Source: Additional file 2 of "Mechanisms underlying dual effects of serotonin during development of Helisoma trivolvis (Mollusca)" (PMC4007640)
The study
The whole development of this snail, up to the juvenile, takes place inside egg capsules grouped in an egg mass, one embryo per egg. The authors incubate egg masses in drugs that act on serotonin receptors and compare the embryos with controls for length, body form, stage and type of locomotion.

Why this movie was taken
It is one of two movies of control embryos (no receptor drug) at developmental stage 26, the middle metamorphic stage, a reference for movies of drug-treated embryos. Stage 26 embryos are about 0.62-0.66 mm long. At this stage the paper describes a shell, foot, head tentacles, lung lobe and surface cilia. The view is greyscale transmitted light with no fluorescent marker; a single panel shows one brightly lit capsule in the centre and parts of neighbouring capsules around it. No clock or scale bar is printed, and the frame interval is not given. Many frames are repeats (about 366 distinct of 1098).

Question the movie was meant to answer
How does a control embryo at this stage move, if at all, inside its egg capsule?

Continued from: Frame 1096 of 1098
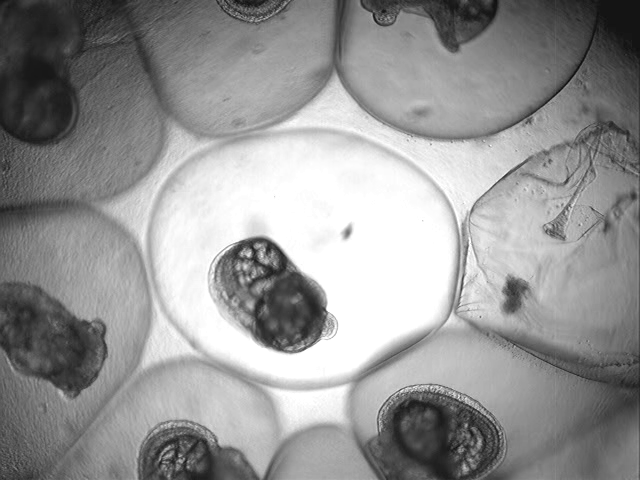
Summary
The control embryo moves almost continuously through its capsule fluid, most likely driven by surface cilia. These are not resolved, so this rests on smooth travel, repeated rolling and the lack of any crawling wave: its outline length varies by only about 2 percent (standard deviation). Head-foot first, it crosses the capsule (frames 1–115), turns near the side wall (by 190), and circles until the end. From then on it makes a little over two full turns, always in the same sense. In all it covers roughly six and a half body lengths, about 4 mm at the stage's stated size. It rolls early, including at one stretch of side wall (147–190) where it rolls again on the next lap (637–667), and also around 337–358 and by 1030. It keeps a steadier, tentacles-spread posture around 241–327 and 727–940. Around 297–327 its head and one tentacle overlap the wall's outline, probably brushing it, just before a roll. The head-foot probably flexes or contracts slightly, without propelling the body.

Pace varies: fastest around 241, 590 and 766–796, slower with a pivot by 871, then recovering. Frame repeats make these speeds approximate. Late on, a loose particle first moves about half as fast as the embryo, then circulates in its turning direction and by 1096 outpaces it, so the fluid is being stirred. Such mixing could help oxygen supply, though this was not measured. The neighbours stay nearly in place.

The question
The control embryo moves persistently: it travels head first along curved paths, always turning the same way and rolling at intervals. Frames 1, 286, 565, 796 and 1096 show the changing positions and headings. The movie answers clearly that it moves and what paths it takes, but only partly how. Travel combined with roll (43–190, 337–406, 601–667, 1030) favours ciliary swimming over crawling. In the companion control movie at the same stage, described by its authors as gliding, the foot stays at the capsule's side wall and the embryo keeps to one part of the capsule while its body shortens and stretches much more (outline length varying by about 8 percent, partly through tilting). This embryo shows neither pattern. The sole-flat posture (727–796) leaves room for intermittent gliding on the capsule floor or roof, which this view cannot exclude. Absolute speed cannot be given without a clock. One swimming embryo among nearly still neighbours cannot represent every control.

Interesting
1. The embryo turns only one way, even clear of the side wall (871–940). Asymmetric cilia or a coiled, lopsided body could cause this. I am confident of the bias in this animal, but not of its cause. Tracking many embryos from a known viewing side and mapping their cilia would test it.

2. The dark particle travels about twice as far as the embryo between 1030 and 1096, rearward along its inner flank. Passive towing does not explain that, and water merely displaced by the body should return more slowly than the body moves; cilia probably pump a capsule-wide swirl. I am fairly confident of active flow, less of its source. Injected beads, high-speed ciliary imaging and oxygen sensors could test the source and its value.

3. Neighbours hardly travel, yet a particle tumbles near one of them through most of the movie. Cilia may stir fluid there without locomotion, or stage, wall contact or brighter light on the central embryo may explain the difference. In the companion control movie a neighbour outside the brightest light turns and shifts freely, so light alone is a weaker explanation. I am sure of the difference but unsure of its cause. Staging each embryo, equalising or moving the light, and tracking beads would separate these.

